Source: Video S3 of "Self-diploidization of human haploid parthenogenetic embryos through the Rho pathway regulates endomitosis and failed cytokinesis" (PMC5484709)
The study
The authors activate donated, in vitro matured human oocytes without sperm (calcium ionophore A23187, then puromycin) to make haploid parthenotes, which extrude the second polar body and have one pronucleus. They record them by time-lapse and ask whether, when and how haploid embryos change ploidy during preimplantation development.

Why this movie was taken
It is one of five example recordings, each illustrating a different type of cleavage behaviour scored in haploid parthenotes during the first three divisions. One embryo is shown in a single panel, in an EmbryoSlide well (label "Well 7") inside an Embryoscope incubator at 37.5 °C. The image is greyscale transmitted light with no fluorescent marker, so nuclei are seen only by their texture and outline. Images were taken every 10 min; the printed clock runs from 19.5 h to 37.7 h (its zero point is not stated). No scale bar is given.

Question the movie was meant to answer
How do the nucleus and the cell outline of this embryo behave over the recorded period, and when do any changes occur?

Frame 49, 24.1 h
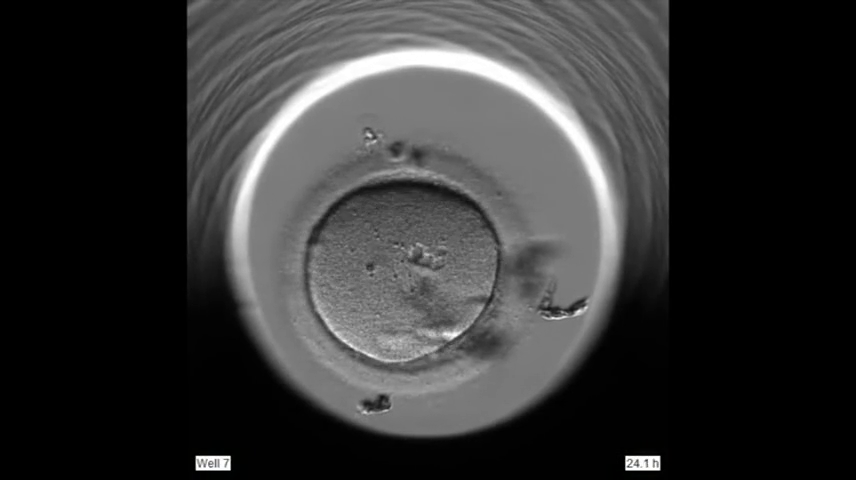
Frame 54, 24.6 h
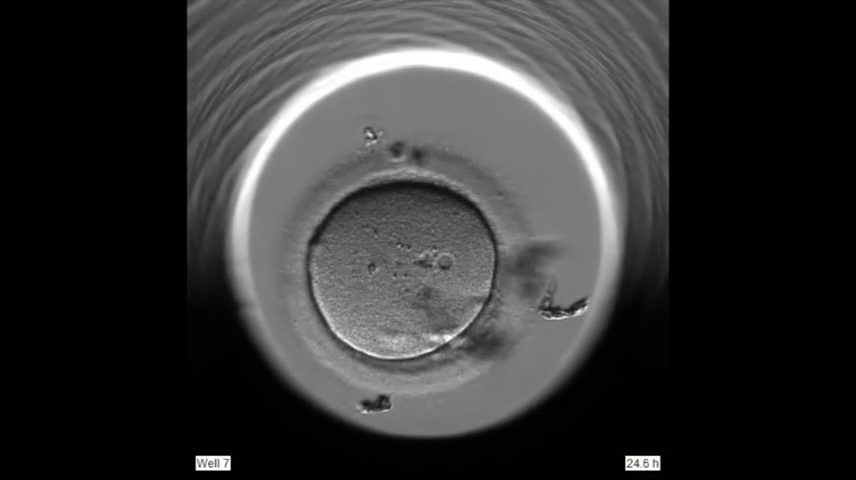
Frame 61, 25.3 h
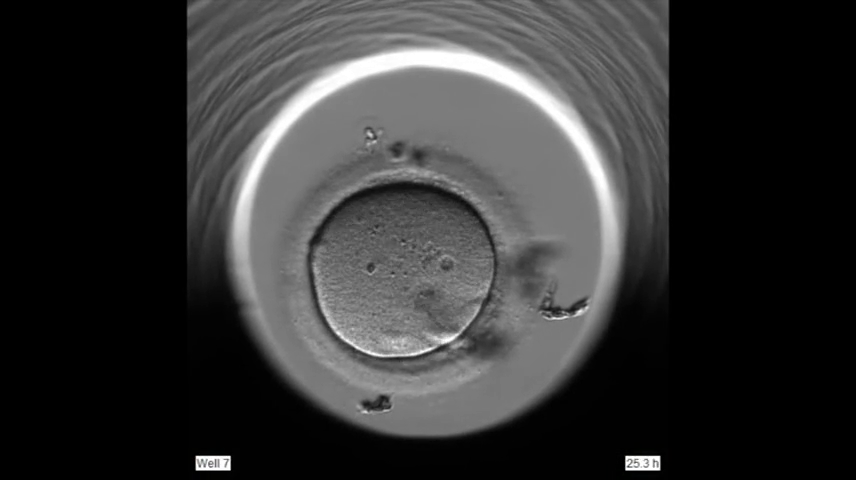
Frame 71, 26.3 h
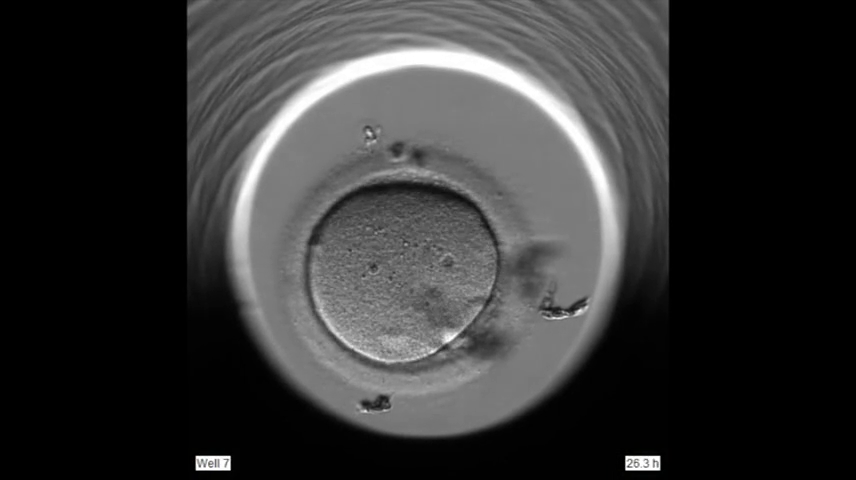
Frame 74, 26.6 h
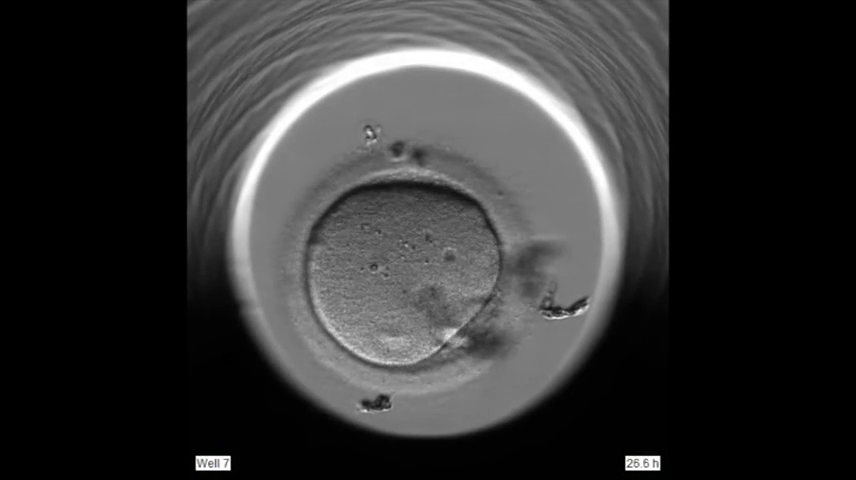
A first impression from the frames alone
A probable complete nuclear cycle in an undivided haploid cell: nuclear loss, two nuclear-like areas, second loss, and never a furrow. Seen: the pronuclear area is lost between 24.0 and 24.1 h. The cell rounds and then relaxes without furrowing. Faint rounded areas with bright bodies appear near the cell centre from about 30.5 h and fade as the cell contracts again at 36.8–37.0 h. Inference: the CDK1 oscillator ran a full cycle of about 13 h while cytokinesis was skipped, leaving two chromosome sets in one cytoplasm, a direct route from haploid to diploid. The count of two nuclei is tentative. One nucleus, or several micronuclei, would point to a different failure: no segregation, or scattered chromosomes.

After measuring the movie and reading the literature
Human haploid egg seems to skip division
In one recorded embryo, a sperm-free human egg loses its nucleus, shrinks by about 15% and relaxes with no visible cleavage furrow, shows what are probably two new nuclei, and shrinks again about 13 hours later, which is the case the source paper labels 'endomitosis'.

What could not be tested comes first. There is one embryo, one focal plane and no DNA marker, so nuclear number, segregation, ploidy and CDK1 activity are inferred. My own test for two nuclei failed: clustering also returned two or more groups when there was one pronucleus or none.

Within those limits the sequence is in the pixels. The pronucleus is a pale disc with bright bodies, present at 24.0 h and breaking up at 24.1 h. A sharper ring beside it survives breakdown and is probably a vacuole. As the pronucleus disappears, the cell draws in to a smooth circle: its cross-section falls from 29,703 to 25,187 px2 by 26.0 h, about 15%, and recovers to 29,486 by 27.0 h. No furrow is visible. At 37.0 h the area drops again, by 11% in one 10-min step. A second size measure agrees.

Between the contractions, bright bodies fall from about 9 per frame to 2, return to 7-8 by 34.5-36.9 h, and fall to 3 with the second contraction. The first fall is gradual and the second begins slightly before the contraction, so the count is a rough guide. Cleared areas appear near (415,253) and (390,275) at about 32 h. Together this argues against one long arrest and for mitotic exit, interphase and a second M-phase entry, with about 12.8 h between nuclear losses. Two nuclei is the likelier count because of appearance and the authors' arrows; one lobed nucleus or several micronuclei remain possible, and the paper's fixed embryos show such variety.

None of the four other movies shows this sequence. In the two where contraction could be checked, S1 and S4, it is absent at nuclear loss. It is therefore not shown to be general in haploid parthenotes.

The source paper already reports the main finding. Fig. 1C shows this embryo with one nucleus, none, then two, labelled endomitosis. The paper gives its frequency, restriction to the first cycle, longer time from nuclear loss to return, mostly diploid FISH in sibling embryos (16 of 17 blastomeres in 4 embryos) and usually normal next division. Contraction after pronuclear breakdown is known in mouse zygotes. Haploid mouse embryos mostly fail at the second mitosis instead.

What is left is a small lead: the contracted state lasted about 2 h, whereas nuclei became visible 6-8 h after breakdown, so nuclear reappearance may overestimate the length of mitosis here. S1 speaks against contraction as a clock. Overall: real, mostly correctly interpreted, already published.

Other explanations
1. One restitution nucleus or several micronuclei (about 30% for nuclear number). For: three clusters fit best at 34.4-36 h; in the paper's fixed failing embryos nuclear masses were single, separate or side by side, and mostly not fully separated. Against: two cleared areas and the authors' two arrows.
2. Prolonged M-phase arrest from 24 to 37 h (about 7%). Against: relaxation at 26.2-27 h, return of bright bodies, second contraction.
3. Bright bodies are granules regrouping or a focus change (about 10%). For: granules persist through the nucleus-free period and form two groups; rounding may itself shift focus and hide bodies. Against: gradual return to the pre-breakdown level, low drift, authors' arrows.
4. Furrow out of the focal plane: not excluded, but the cell stays single.
5. Osmotic or optical contraction: it starts with nuclear loss at 24.1 h and reverses, but volume was not measured.

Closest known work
PMC5484709 (source, opened): nearest. Same embryo and same interpretation, with frequencies and FISH. Left over: the outline trace and second contraction, in one embryo.
PMC8713988 (passages opened): mouse zygote area changes of 7-9%, quick reduction after pronuclear envelope breakdown, inhibited by an actin-disrupting agent; similar shape changes in some human zygotes with abnormal pronuclear number. Here the contraction is larger and is followed by relaxation without division.
PMC12800424 (passages opened): haploid mouse embryos fail segregation or cytokinesis and become binucleated from the second mitosis, with over 95% completing the first. Here the first fails, in human.
PMC9356443 (opened; abstract passage only): fusion or failed cytokinesis in human embryos tested for ploidy.
PMC11199590 (opened, searched words gave no match; opening of abstract): spindle shape and multinucleation at the human first mitosis.

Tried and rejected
Counting nuclei by clustering bright bodies: fails, as it also returns two groups with one pronucleus and more with none. Full-outline tracer on S1 and S2: jumped between cell edge and an outer edge, replaced by median opposite-rim diameters and inspection of S1 and S4. Reading the sharp ring as the pronucleus: rejected, since it survives breakdown. Contraction as a general mark of M phase in haploid parthenotes: rejected, absent in 2 of 2 other movies checked. Duplicate frames were removed before measuring.

